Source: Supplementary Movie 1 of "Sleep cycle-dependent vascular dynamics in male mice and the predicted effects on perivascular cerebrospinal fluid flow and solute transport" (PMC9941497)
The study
The authors use two-photon microscopy in naturally sleeping, head-fixed male mice (no anaesthesia or sedatives) to measure brain blood vessels and the perivascular spaces around them in different sleep and wake states. They use the measurements to model fluid flow and solute transport.

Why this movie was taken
It is a 2D time series complementing the line scans used for the main measurements. It shows one penetrating arteriole in layer II/III of the somatosensory cortex of a GLT1-eGFP mouse, seen through a cranial window. Red is Texas Red-labeled dextran in the vessel lumen; green is eGFP in astrocytes, including the endfeet around the vessel. The authors define the perivascular space as the dark gap between red lumen and green endfoot tube; it also contains vessel wall and other cells. Single panel; on-screen text names the sleep-wake state, and a clock starts at 00:00. The methods give 30 Hz for image acquisition; playback speed is not stated. Scale bar 20 µm.

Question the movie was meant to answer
Do the widths of the lumen, the endfoot tube and the gap between them differ between sleep-wake states, and if so, how?

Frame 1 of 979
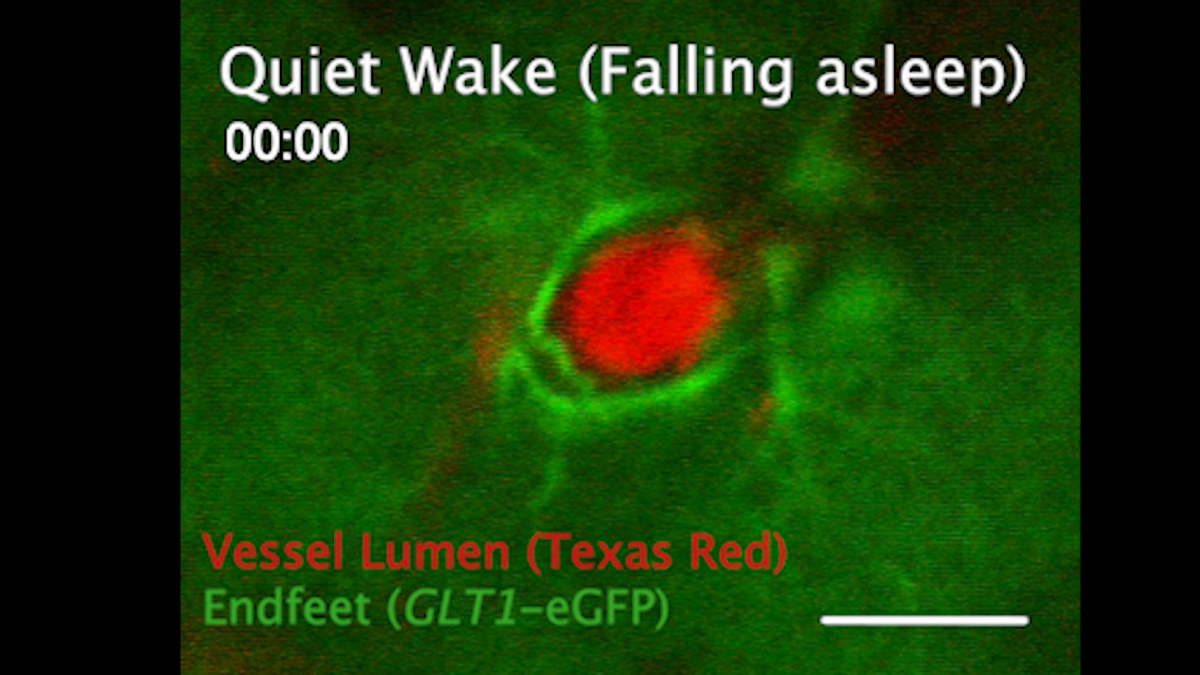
A penetrating arteriole carries blood down into the somatosensory cortex, and here it is cut in a slightly oblique cross-section. Texas Red-dextran fills its plasma and marks an oval lumen, about 13 µm across its short axis and 15.5 µm along its long axis at half brightness. Around the lumen, unlabelled endothelium and smooth muscle form the wall. Outside that, astrocytes wrap the vessel in endfeet, whose eGFP outlines an incomplete tube with fine processes running off into the neuropil.

The dark space between lumen and endfeet therefore holds wall as well as fluid, so it is not purely a fluid channel. It is thin and uneven here, about 2–3 µm from lumen edge to endfoot crest, and on one flank a separate astrocytic strand encloses a small dark pocket. On the opposite side the endfoot boundary is faint or interrupted, so the gap is hard to define there.

Smooth muscle tone sets the lumen's width. In other work, noradrenaline from the locus coeruleus, neuronal activity and CO2 all alter that tone, and noradrenaline fluctuates during NREM and falls to low levels in REM (PMC9099715). If the lumen dilates, it must either squeeze the gap or push the endfeet outward into compliant tissue. The movie can separate these outcomes by following both borders.

The mouse is labelled quietly awake and falling asleep. This single frame supplies the baseline calibre, but cannot yet show whether the vessel is stable or oscillating.

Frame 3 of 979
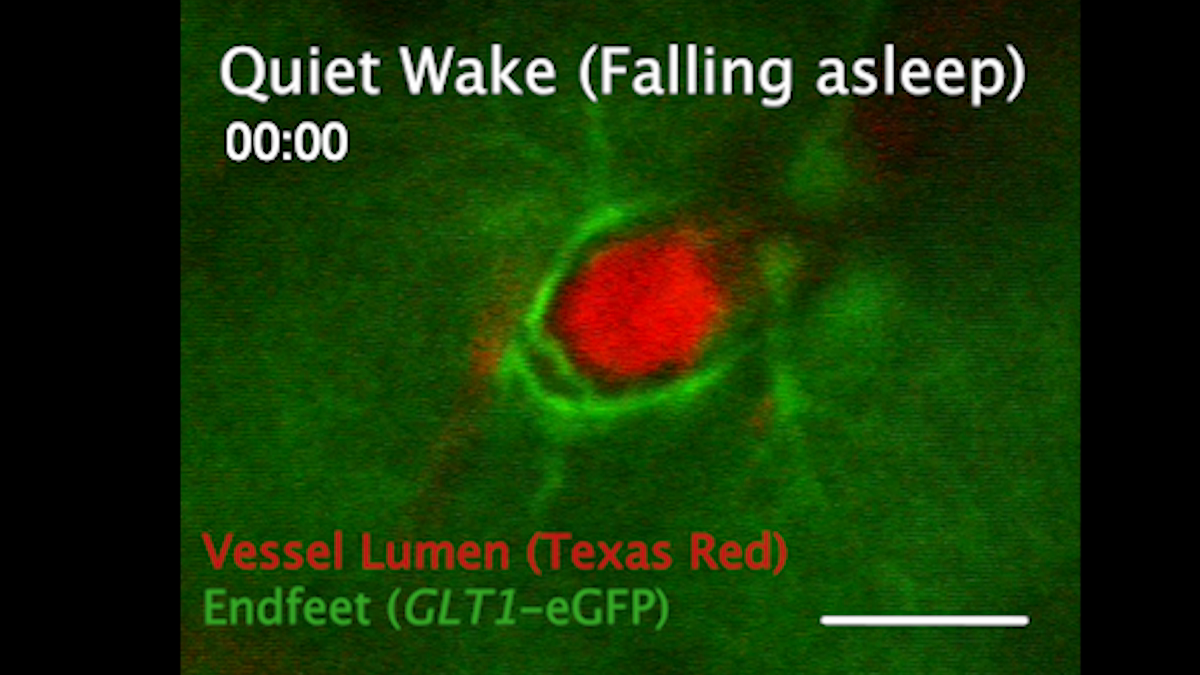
The arteriole holds its calibre over this interval, and the on-screen clock has not left 00:00. The dextran-filled lumen is still about 13 µm across its short axis, and the endfeet keep nearly the same spacing from it. The slight displacements fit small brain movement or noise better than a change in smooth muscle tone.

Steady calibre is expected over so short a time: in other work, even directly stimulated arteriolar smooth muscle takes about 0.3 s to begin constricting, and visually evoked dilation takes seconds to develop (PMC9481242). This is therefore a repeat of the baseline and says nothing yet about sleep.

The repeat does show that the strand-bounded pocket and the faint endfoot border on the opposite flank persist. They are probably real features of this optical section, although a faint border may mean weak eGFP or an oblique endfoot rather than missing coverage. The eGFP signal is slightly weaker across the whole field, so small brightness changes here are not local biology.

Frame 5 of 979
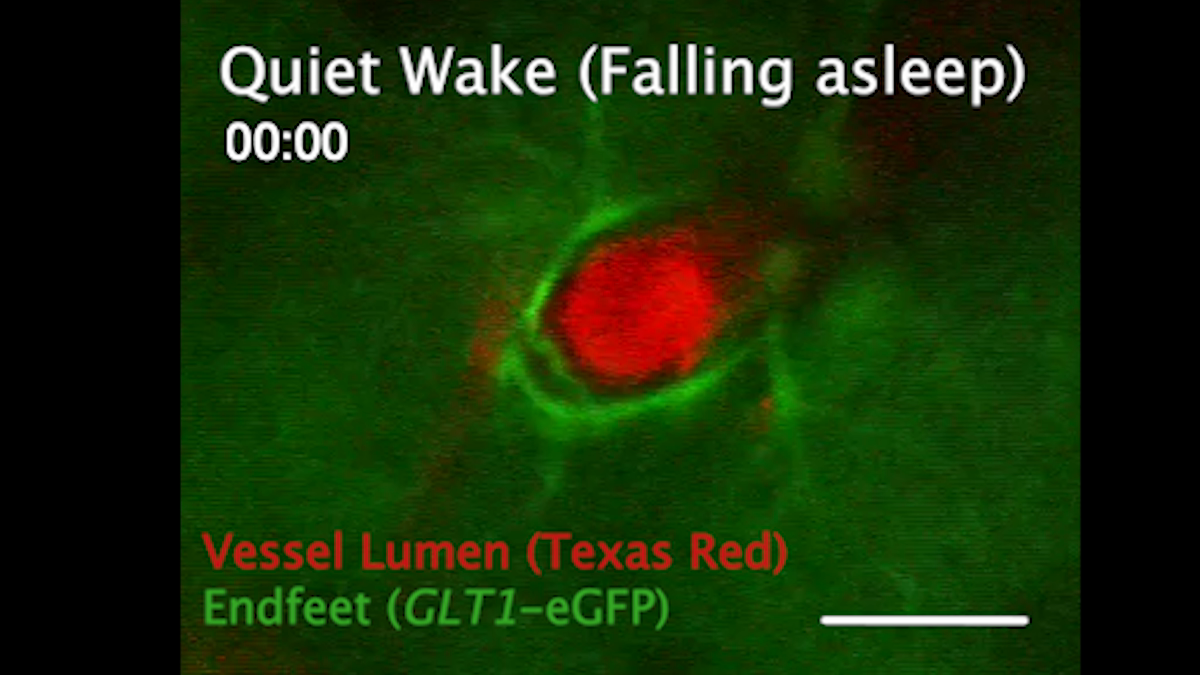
The arteriole still shows no clear change in tone. The dextran-filled lumen stays about 13 µm across its short axis, the endfeet keep nearly the same distance from its well-defined flank, and the clock remains at 00:00.

The eGFP signal falls by about a quarter across the whole field since the first frame. Astrocytes do not lose eGFP this quickly, so this is probably the start of illumination or bleaching rather than biology, and it explains much of the fading of the rounded astrocytic profiles beside the vessel. The profile opposite the well-defined flank and one above it fade by a further fifth, while the endfeet do not, so the tissue may also have moved slightly in depth. Breathing, heartbeat or small body movements could do this in a head-fixed mouse, but the frames do not say which.

This matters for the gap: a small shift in depth can alter its apparent width where the endfoot border is oblique or faint, without any fluid or wall movement. A state-related change should therefore persist and involve the clear borders.

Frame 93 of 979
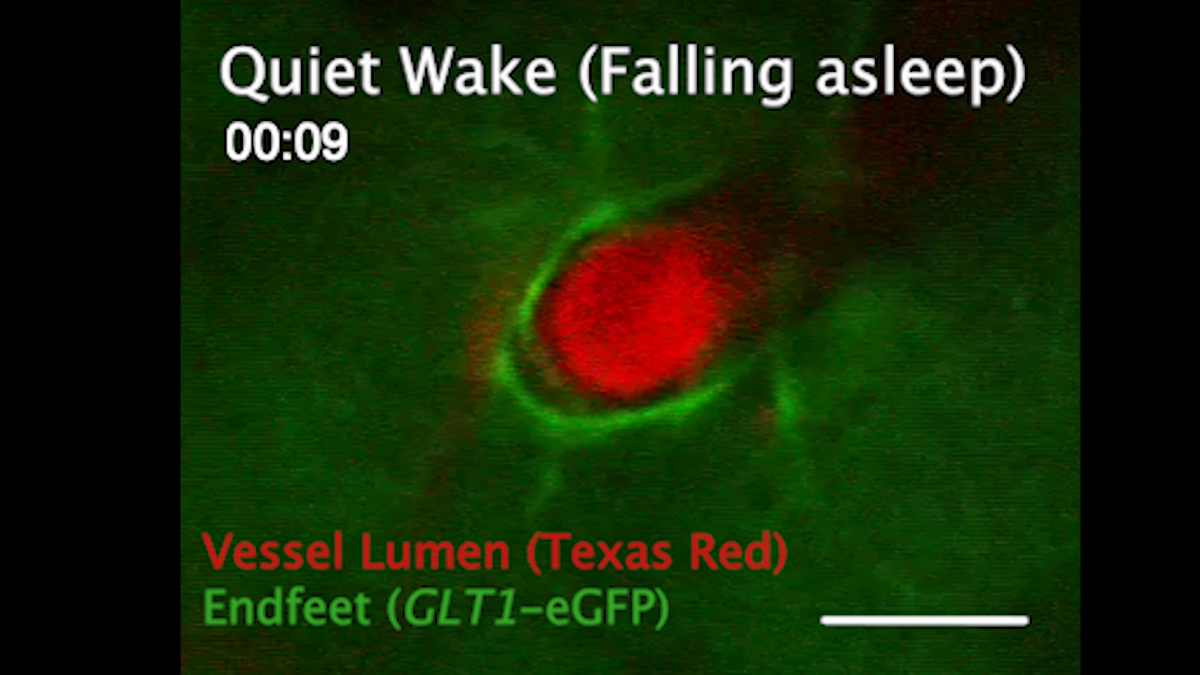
The arteriole begins to dilate while the mouse is still labelled quietly awake. Over nine seconds on the clock, the short axis of the dextran-filled lumen widens from about 13 to 15 µm and its long axis from about 15.5 to 17.5 µm. The growth is uneven: a small rise in the first two seconds, several seconds of near-constant calibre at about 14 µm, then a clear widening in roughly the last half second. That pace suits relaxing smooth muscle, and falling noradrenergic drive during drowsiness is one possible cause, though nothing here measures it.

Both possible outcomes of dilation occur. The lumen encroaches on the gap by about 0.3 µm along the well-defined flank, while the endfeet there and below the vessel move outward by roughly 0.7–1 µm. Because opposite sides of the tube move apart and distant tissue barely moves, the surrounding tissue seems to yield.

However, nearby astrocytic profiles and the strand bounding the pocket fade as more of the upper endfoot comes into view, so a depth shift may contribute. The dilation needs to persist or recur before it can be tied to sleep onset.

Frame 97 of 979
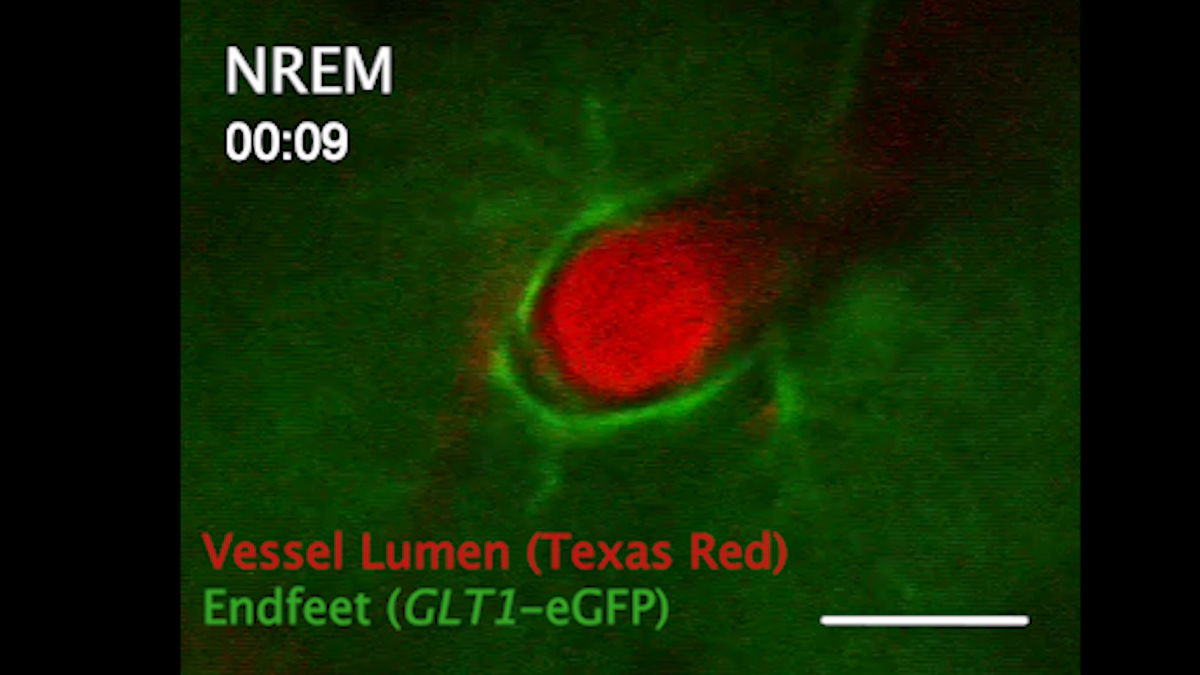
The arteriole keeps dilating as the mouse's state label switches to NREM. The short axis of the dextran-filled lumen grows from about 14.9 to 15.4 µm over these few tenths of a second, and its profile area by a little under a tenth, with both axes widening. The endfeet on the well-defined flank shift outward by a further 0.2 µm or so and those below it stay put. The clock still reads 00:09, so this rise continues one that began before the label rather than answering it. The label probably marks a scored boundary in brain and muscle activity rather than a switch in the vessel, and arousal drive may already have been falling during drowsiness, though drive is not measured here.

The rounded astrocytic profile opposite the well-defined flank and another above it remain faint, and the former is at its faintest so far. Either a widening vessel displaces or masks them, or the dilation comes with a depth shift, so focus is not yet excluded. The following seconds must show whether NREM holds, enlarges or destabilises the calibre.

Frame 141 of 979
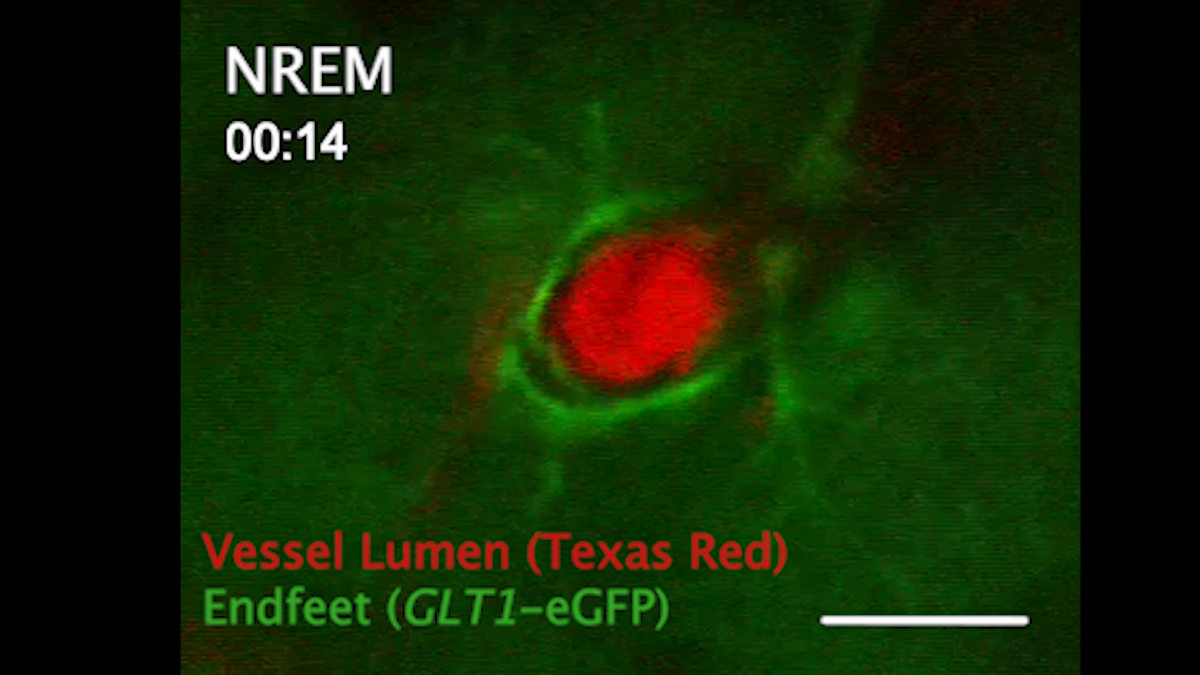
The arteriole has not settled into a wider calibre in early NREM; its lumen fluctuates over seconds. The short axis of the dextran-filled profile falls from about 15.4 to 14.5 µm by 11 s, widens again to about 15 µm by 13 s, then falls to about 13 µm at 14 s, slightly below most of quiet wakefulness. Smooth muscle relaxing and re-contracting could produce this. In other work, arterioles dilate and constrict slowly in NREM (PMC7758068) and noradrenaline fluctuates too, but so few swings cannot establish a rhythm or its driver.

The endfeet below the vessel move inward by roughly 0.7 µm as the lumen shrinks, and those on the well-defined flank follow by a similar amount, so the tube follows the vessel rather than staying rigid. The lumen retreats farther than the endfeet, and the dark gap widens on both sides, the reverse of the earlier squeeze.

Astrocytic profiles on the opposite side sharpen whenever the lumen narrows, so depth shifts may contribute. Yet both endfoot borders move toward each other while distant tissue stays within about 0.4 µm, which sideways movement alone cannot explain.

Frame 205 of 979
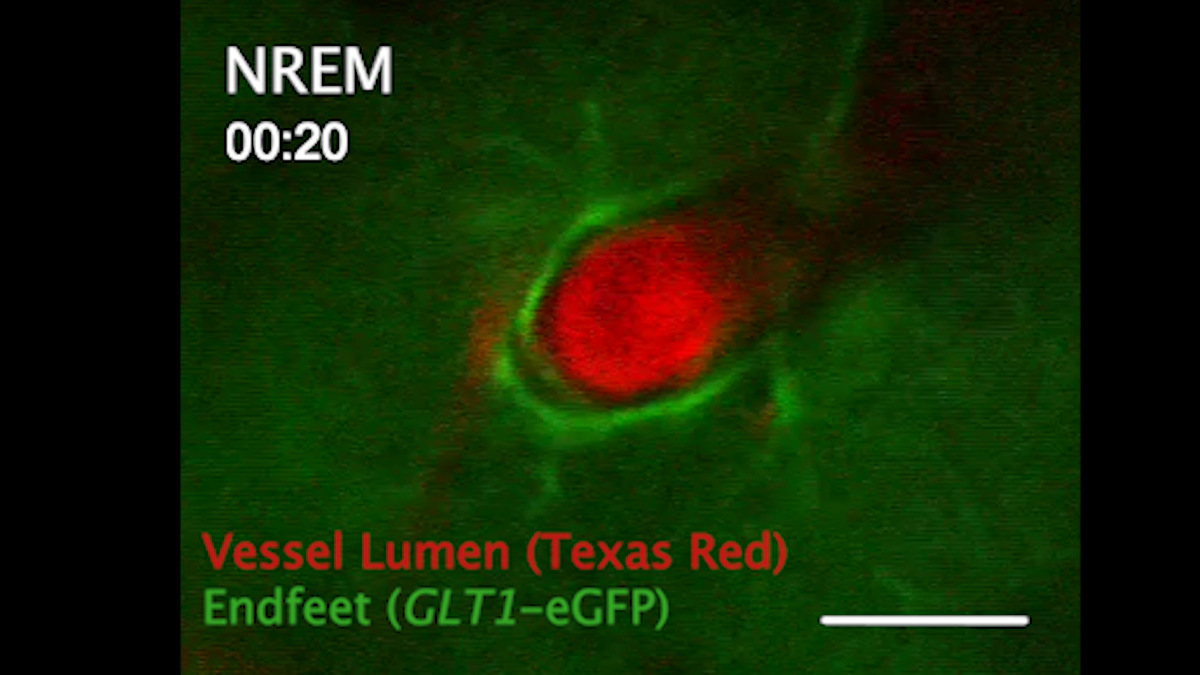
The arteriole does not rest during these six seconds of NREM but swings through two constrictions and a new dilation. The short axis of the dextran-filled lumen falls to about 12 µm just before 15 s, its narrowest so far and below quiet wakefulness, recovers to about 14 µm within a second, and stays near there until it dips again to about 13 µm at 19.6 s. It then widens to about 15 µm in under a second. Swings this fast and irregular fit spontaneous vasomotion, in which smooth muscle alternately contracts and relaxes. Noradrenaline may modulate it, but is not measured here.

The gap varies the opposite way. At the deepest constriction the endfeet below have moved inward by almost 1 µm from the earlier wide phase but the lumen edge by nearly 2, so the gap there opens to about 3 µm; in the final dilation the lumen takes it back and the endfeet below and on the well-defined flank move outward again by roughly 0.6–1.2 µm.

The strand across the dark pocket and the profile opposite sharpen at both constrictions and fade at the dilation. Either a narrowing vessel lets neighbouring tissue fill in, or calibre and focal depth change together, so the true swings may be smaller than they look.

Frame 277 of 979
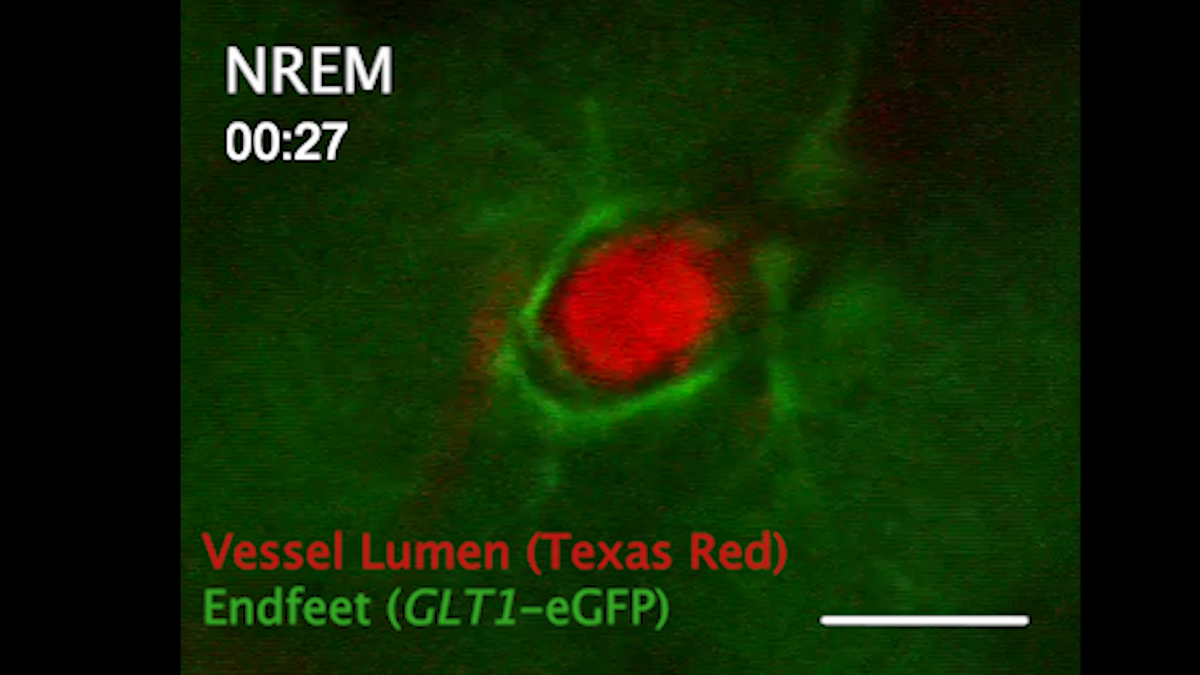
The arteriole spends most of these seven seconds of NREM wide, but with repeated partial constrictions rather than a plateau. The short axis of the dextran-filled lumen peaks at about 15.5 µm near 21, 24.5 and 26 s, falls back to about 14 µm at 23 s and less deeply at 25 s, then drops to about 13 µm over roughly the last second. Peaks a few seconds apart suit irregular vasomotion in smooth muscle. Returning noradrenergic drive could cause the final constriction, but it is not measured here.

As the lumen shrinks at the end, the endfeet below move inward by about 0.5 µm and those on the well-defined flank by about the same, while the lumen edge retreats by about 1 µm. The dark gap therefore widens on both sides. The tube recoils only partly, and fluid could re-enter the freed space, though no tracer shows flow.

Astrocytic profiles opposite the well-defined flank return at the 23 s dip and more strongly with the final constriction. This repeated coupling fits tissue filling in beside a narrowing vessel, but a calibre-linked depth shift could produce it too.

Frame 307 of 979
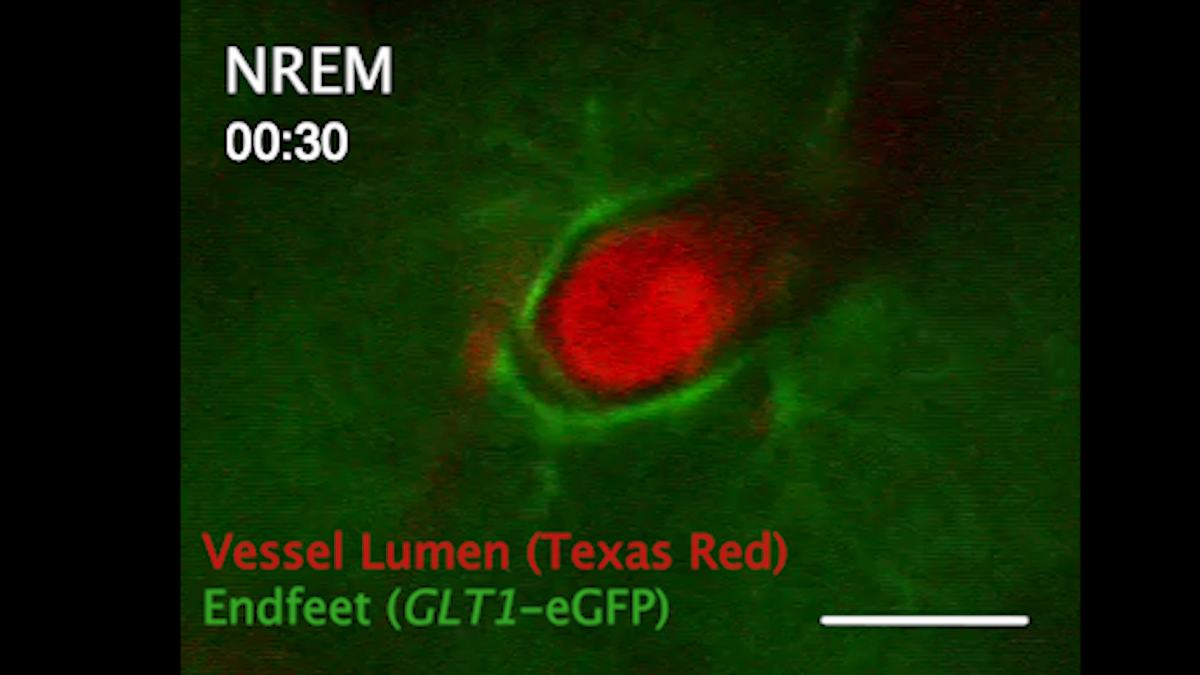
The arteriole keeps oscillating in NREM, now with a period of about two seconds. The short axis of the dextran-filled lumen widens from about 13 to 14.5 µm by 28.8 s, narrows to about 13 µm at 29.8 s, and widens again to about 14 µm by the end. Its edge there blurs into dim dextran signal running along a dark track, toward the side with no clear endfoot border. Smooth muscle may be contracting and relaxing, but a slanted stretch of vessel entering the section could add to the apparent width.

During the last rise the endfeet below and on the well-defined flank move outward by about 0.2–0.5 µm while the lumen edge moves by 0.8–1 µm, so the lumen mostly takes up part of the gap rather than pushing the tube outward.

The astrocytic profile opposite fades, sharpens and nearly vanishes in step with these swings. Distant tissue shifts by only about 0.2 µm and opposite lumen edges move apart, so sideways movement does not explain them; a change of calibre, or of depth along a tapering vessel, does.

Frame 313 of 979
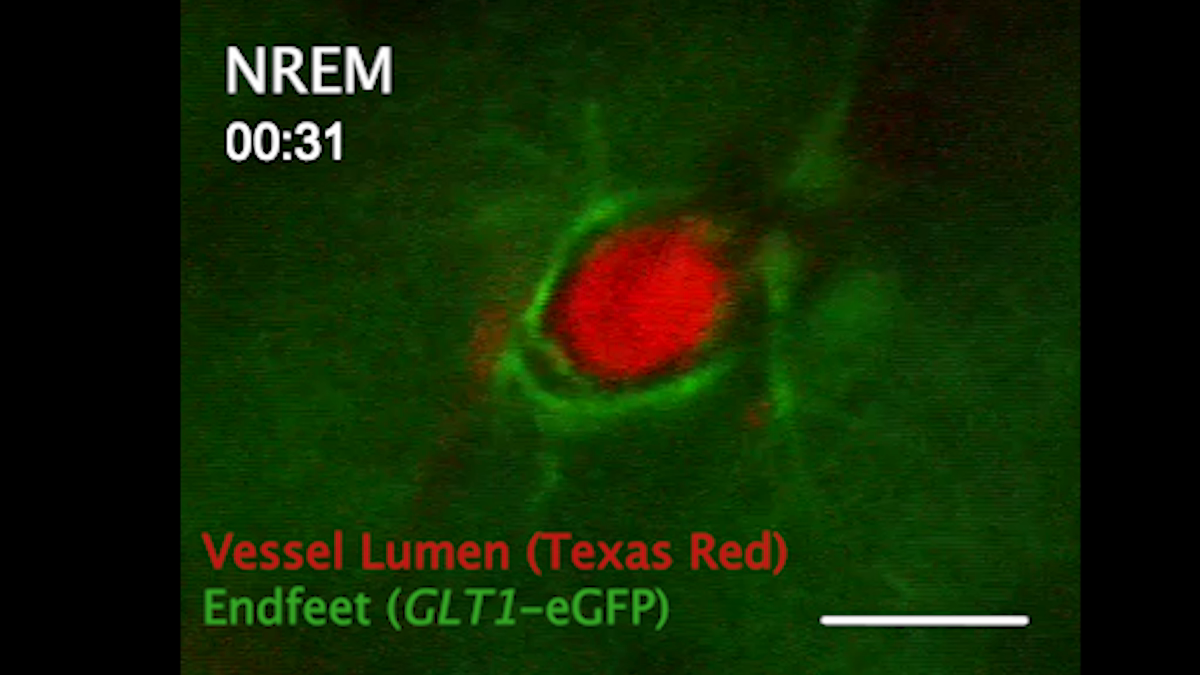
The arteriole's widening does not persist: within about 0.6 s of NREM the short axis of the dextran-filled lumen returns from about 14 to 13 µm. The profile loses about a sixth of its area, most of it within roughly 0.2 s, and the dim dextran along the dark track fades with it. That is fast for smooth muscle alone, so a slanted stretch of vessel leaving the section probably contributes.

The borders do not move as one, however. The lumen edge retreats by about 0.5 µm on the well-defined flank and nearly 1 µm below, while the endfeet follow by only about 0.2–0.4 µm, so the gap widens by roughly half a micrometre on both sides. Sideways movement would have carried both borders together and left the gap unchanged, so some real constriction is likely.

An astrocytic process sharpens opposite the well-defined flank, about 5 µm beyond the lumen, and the strand across the dark pocket reappears. If that process is the endfoot border, the gap is much wider on this side; it could equally be a neighbouring process beside the slanting vessel.

